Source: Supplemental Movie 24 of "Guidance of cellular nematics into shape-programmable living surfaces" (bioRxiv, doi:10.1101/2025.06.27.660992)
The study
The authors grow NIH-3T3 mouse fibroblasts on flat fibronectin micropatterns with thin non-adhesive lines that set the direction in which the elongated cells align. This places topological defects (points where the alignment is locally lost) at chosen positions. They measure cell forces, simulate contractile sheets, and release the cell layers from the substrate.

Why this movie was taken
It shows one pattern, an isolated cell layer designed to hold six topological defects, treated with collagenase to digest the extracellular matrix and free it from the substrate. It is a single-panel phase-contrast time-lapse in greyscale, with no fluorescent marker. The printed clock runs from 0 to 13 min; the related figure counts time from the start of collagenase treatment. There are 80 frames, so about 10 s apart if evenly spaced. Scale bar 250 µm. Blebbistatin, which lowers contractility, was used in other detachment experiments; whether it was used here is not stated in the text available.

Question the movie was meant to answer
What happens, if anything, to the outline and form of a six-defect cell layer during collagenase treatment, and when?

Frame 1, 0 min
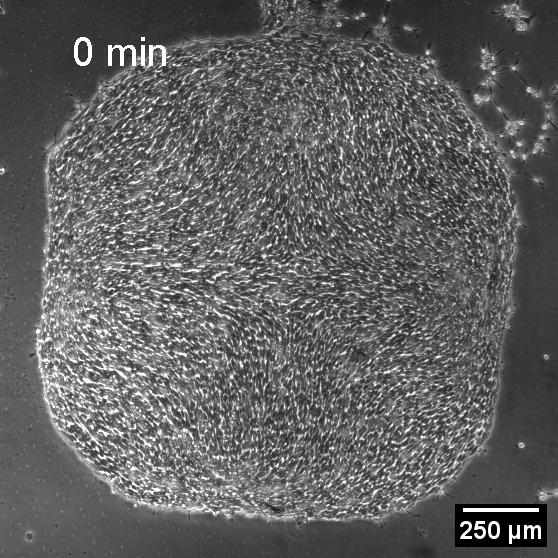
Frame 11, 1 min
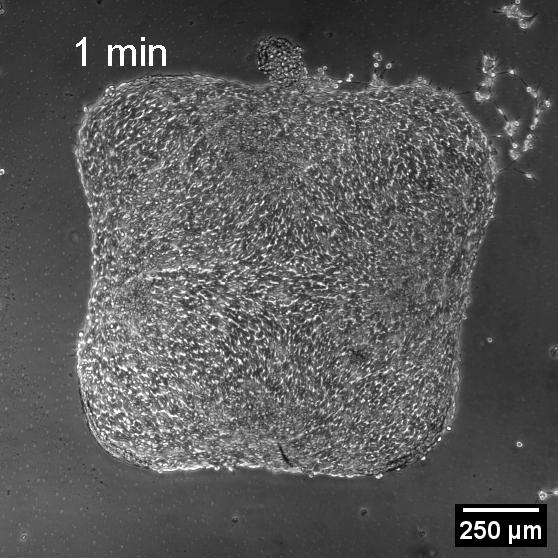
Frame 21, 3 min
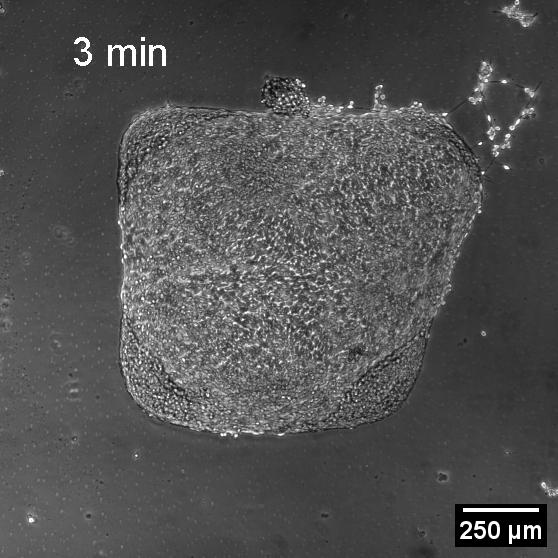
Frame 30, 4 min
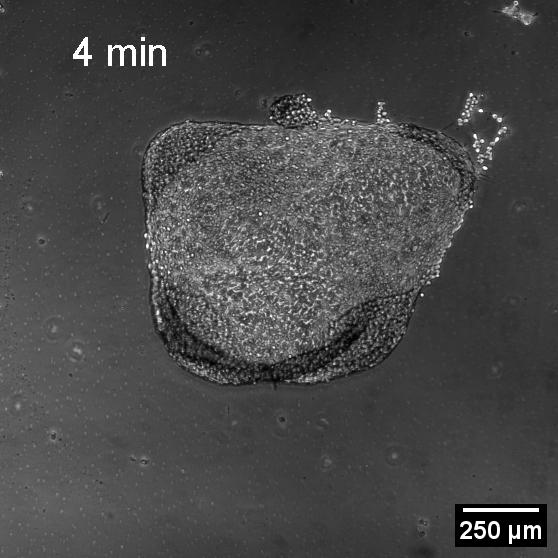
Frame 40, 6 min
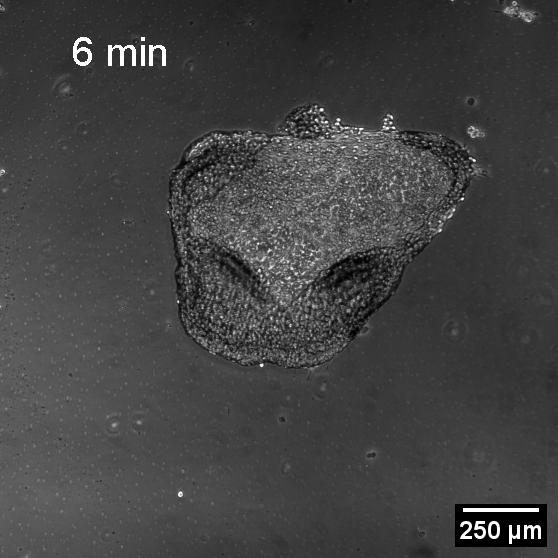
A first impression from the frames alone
The +1/2 defect cores change first in plane but fold late; bending starts between them. Fine-grained patches appear at the mid-sides by about frames 3-7, as the sides begin to draw in. Yet the first dark creases, from about frames 11-19, are at the corners between these sites. The upper +1/2 patch still looks flat at frames 21-28 and only later is partly covered by the upper-left flap. Positive defects in contractile or growing nematic sheets are often expected to seed out-of-plane tips. Here they seem to act as in-plane sinks where cells crowd or tilt, while bending starts where cells run along the margin. This is an inference, because phase contrast would miss a smooth bump without a crease.

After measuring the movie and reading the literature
Defect sites shrink first; corners between them fold
In one freed six-defect fibroblast sheet, the regions around the four +1/2 defects shorten in the plane first and visible creases then begin at the corners between them, an order the source paper already describes in outline; whether the defect sites were truly flat was not measured.

A six-defect fibroblast layer is freed from its dish by collagenase. The first reader proposed that the four +1/2 defects, at the middle of each side, change early but in the plane, and that bending begins at the corners between them. The deciding test, height over time, cannot be run on this phase-contrast movie, and the nearest proxy elsewhere came out against the idea.

The visible order is real in this one layer. By frame 7 the upper, left and lower defect patches have lost 30-37% of their area, more than all four corners (6-19%); the right patch, at 19%, only ties with one corner, and the centre loses nothing. A synthetic test recovers known strain. Creases then appear at three of four corners by frames 11-17; the upper right is slower. The lower and left defects darken only after frame 27, and the upper and right are still bright at frame 41.

The interpretation needs trimming. The cores are not sinks drawing cells in from all sides: all four shorten mainly along head-to-tail, while corner regions shorten along the margin. Nor is shortening confined to the cores: it is broad along the sides and weak close to the edge. The fine-grained patch is partly there at the start. These directions fit contraction along the cells' long axis. I infer, without a test, that pulling a side straight in can stay flat while shortening the rim makes it curl.

Other movies are mixed, two of four. A four-defect layer and, weakly, a two-defect layer with defects at the long sides fold first away from the defects. With defects at the ends, nuclei leave the focal plane first at those ends, so defect sites may lift early, or thicken. As the pointed ends go first in both two-defect layouts, outline geometry is a live rival. With head-to-head defects, creases form around the +1/2 pairs. The authors' six-defect simulation bulges in the centre first, then lifts the rim with notches at the mid-sides. A debris clump may delay the upper defect.

The source paper already states head-to-tail retraction, a square layer, and then folding from compression between defects, and prints this movie with the sites marked. A separate paper on detached 3T3 sheets finds contraction along the director and mounds at +1 defects. What is left as new is timing and local strain by site in one layer: a useful measurement of a reported sequence, not a new phenomenon.

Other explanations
1. Corner geometry: contraction makes corners, and corners or pointed ends curl in any thin sheet. About 40% as a contributor. FOR: in Movie 19 the sharp ends of the ellipse fold first and in Movie 9 the same ends lose z=0 nuclei first, although defects sit at different places. AGAINST: Movie 26 folds inside; tangential shortening at the corners precedes the creases.
2. Cores lift early as a smooth bump that phase contrast misses. About 30%. FOR: in Movie 9 edge nuclei signal at frame 4 relative to frame 1 is R 0.44 and L 0.49 against U 0.96 and D 0.73. AGAINST: crowding, thickening or rim overlap could also remove nuclei from one plane; it is a two-defect layer.
3. Uneven detachment or tethering: about 60% to explain the upper core's lateness, since the upper side carries a debris clump and stays bright; it does not explain the lower and left cores, which also fold after their corners.
4. Imaging artefact (drift, focus, splice): under 5%; background and intensity are steady.

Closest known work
Source preprint (10.1101/2025.06.27.660992), opened, nearest: same movie, same order in words. Left as new: local strain and crease timing by site in one layer, and that cores look flat while corners crease.
PMC13274700 (Actuation of Cell Layers in Three Dimensions), opened by passage, nearest independent paper: detached NIH-3T3 sheets contract most along the director, and +1/-1 arrays give mounds at +1 defects. Same: director-guided contraction, defect-linked curvature. Differs: full-integer defects, end-state height; no time order in the passages read. It notes that sample corners sometimes fold inward, blamed on liquid movement, which also supports rival 1.
PMC5368972, opened by passage: director patterns with disclinations programme folds in passive films.
PMC6018151 (contractile actomyosin sheets: contraction starts at boundaries and ends in buckling), abstract opening only.
PMC10019763 and PMC9844985, abstract openings only.

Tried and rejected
Sector brightness in an edge band: usable for late folding only, because illumination is uneven and debris biases the upper sectors. Corner strain after about frame 11: overlap and curl spoil the flow. The rule that bending starts wherever cells run along the margin: weakened by near-tangential director at two mid-sides. Sink in the sense of equal crowding from all sides: rejected, shortening is mainly along one axis at all four cores. Shortening confined to the cores: rejected, it is broad along the sides. Fine texture as a new event: only partly true.

